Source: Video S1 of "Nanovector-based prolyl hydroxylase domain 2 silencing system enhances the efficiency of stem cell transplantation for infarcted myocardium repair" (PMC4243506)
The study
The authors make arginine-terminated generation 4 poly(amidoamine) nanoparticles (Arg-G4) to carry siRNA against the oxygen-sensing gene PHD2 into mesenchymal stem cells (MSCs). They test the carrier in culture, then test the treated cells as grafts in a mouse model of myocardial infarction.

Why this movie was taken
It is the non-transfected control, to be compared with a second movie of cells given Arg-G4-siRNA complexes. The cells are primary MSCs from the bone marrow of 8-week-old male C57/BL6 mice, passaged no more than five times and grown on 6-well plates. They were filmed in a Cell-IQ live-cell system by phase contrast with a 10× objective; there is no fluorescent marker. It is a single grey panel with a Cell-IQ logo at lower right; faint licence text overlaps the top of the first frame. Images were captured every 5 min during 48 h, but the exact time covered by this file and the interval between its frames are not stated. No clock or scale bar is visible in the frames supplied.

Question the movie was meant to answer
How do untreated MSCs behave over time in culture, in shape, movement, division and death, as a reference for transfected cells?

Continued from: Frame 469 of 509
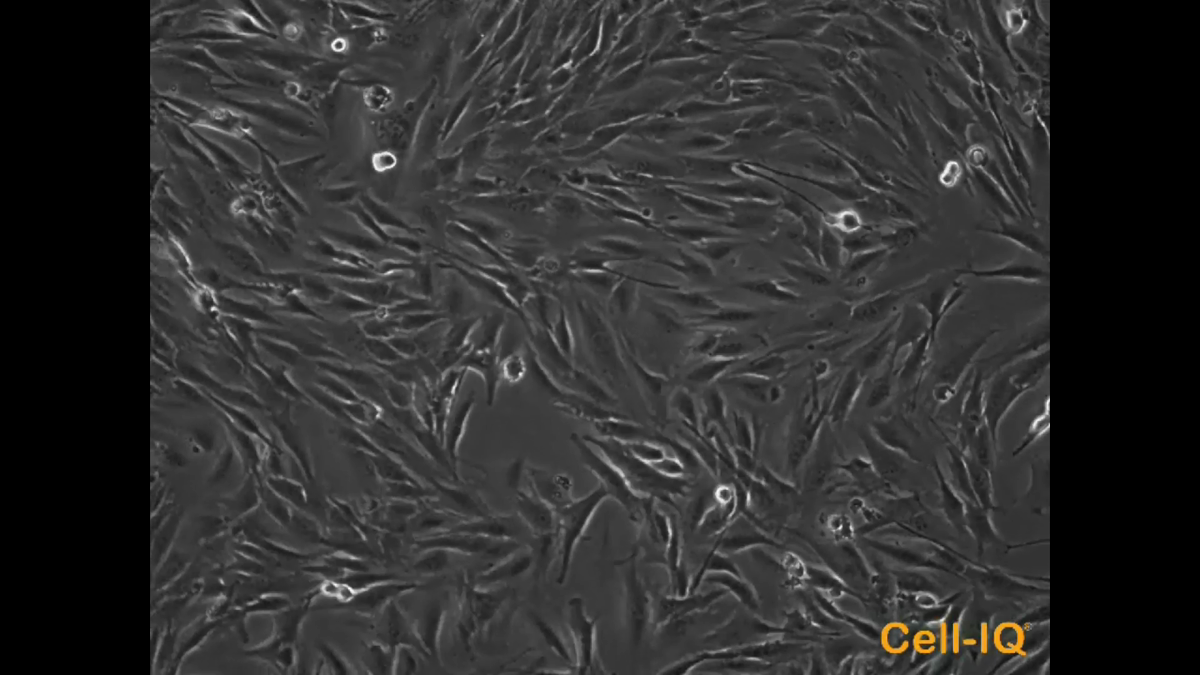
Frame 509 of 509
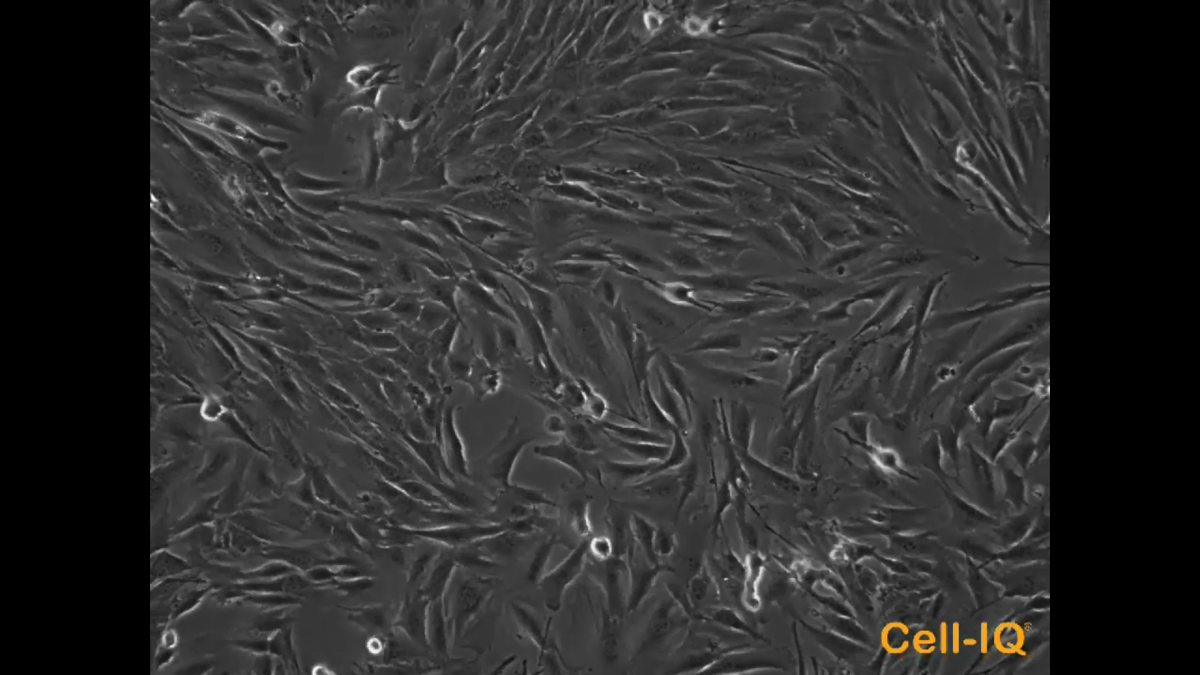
These untreated MSCs are still dividing as the film ends, though aligned spindles now cover most of the plate and mitosis is rarer: isolated bright spheres number about one to six per image, against nine to thirteen around frame 427. Crowding may be slowing the cycle at last. In the right-hand region, neighbouring spindles pull into a chain of bright spheres and doublets, then soon lie as low, angular cells. At the lower edge of the central open plate, a sphere cleaves and one sister still looks rounder, again suggesting that each rebuilds its adhesions separately.

In the upper gap, the flat cell with many nucleoli rounded near frame 482 into a sphere about 1.5 times the usual rounded-cell diameter, broke into several lobes by 493, then gave apparently three or more slim or angular cells. Its size suggests polyploidy and possibly a multipolar division, though blebs could add lobes. A low cell appeared where the tumbling doublet had touched it, so at least one of those daughters probably respread. The granular body stays unspread almost to the end.

The control baseline is therefore persistent division and migration, with some death: granular remnants still lie at the lower right.

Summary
Untreated MSCs alternate between spread, migrating interphase and brief, rounded mitosis. Adhesion, protrusion and contraction probably drive this cycle, though phase contrast shows only its shapes. No clock is visible, and the 509 frames hold only 143 different images, each repeated three or four times. Spread over the stated 48 h these lie about 20 min apart; at 5 min they would span only about 12 h. The first fits better, because one migrant took about five images from rounding to respreading (90–108), about 100 min against an unlikely 25.

At frame 1, broad, spiky and spindle-shaped cells sat in loose clusters on bare plate. By frame 131 one migrant had crawled, rounded, divided and yielded two crawling daughters. Divisions came throughout and often from frame 241, with lulls near 309, 363 and 447; rounded cells became rarer after about 432 but persisted to frame 509. Cell-covered area grew from roughly a third to nearly nine tenths of the field, as slim, locally aligned spindles. A minority failed. Three cells showed two lobes, then one sphere (by 89, 129 and 296), and later swelled, dulled or turned granular; another swelled by 301 and shrank to remnants by 363.

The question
The movie answers clearly in kind but only partly in quantity. Untreated MSCs stay adherent, move and divide throughout: frames 1, 251, 327, 397 and 509 show increasing density and a shift from broad shapes to aligned spindles. Frames 65–131 show migration and a followed division; 251–301 and 377–427 show many more. Death is present from about frame 100 and remains the minority outcome (131–195, 301–363), while several suspected deaths were wrong or unresolved. Rounding alone is therefore a poor toxicity measure. One field without a viability marker, tracking or confirmed timing gives no rates, and cells entering the field may add to density. Carrier effects need quantitative comparison with the transfected movie.

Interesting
First, a large flat cell in the upper-left gap, with many prominent nucleoli (frame 327), stayed spread until about 479, then rounded into a sphere about 1.5 times the usual diameter, became lobed (493) and gave several cells by 504. It could be a polyploid cell dividing multipolarly, or two blebbing daughters. A second, smaller flat cell also became several lobes (379–389). Confidence is moderate for unusual size, low for multipolarity; film H2B and tubulin reporters and measure DNA content.

Second, granular bodies travelled on or inside cells. One burdened cell rounded at 239, never gave spread daughters and swelled by 301; another ragged cell with such material apparently divided (363–377). Bone-marrow MSCs can engulf dead cells (PMC10349065), but whether this affects division is open. Confidence is moderate for association, low for engulfment. Add pH-sensitive-dye-labelled apoptotic cells, image confocally and follow the carriers' divisions.

Third, neighbours often divided nearly together (251, 427), even within aligned, crowded groups. Shared ancestry, local signals or chance could explain this. Contact inhibition is at most partial, although fewer rounded cells near the end may show it beginning. Confidence is moderate for the pattern, low for its cause. Track lineages with a FUCCI reporter, compare mitosis timing with randomised positions, and vary seeding density.

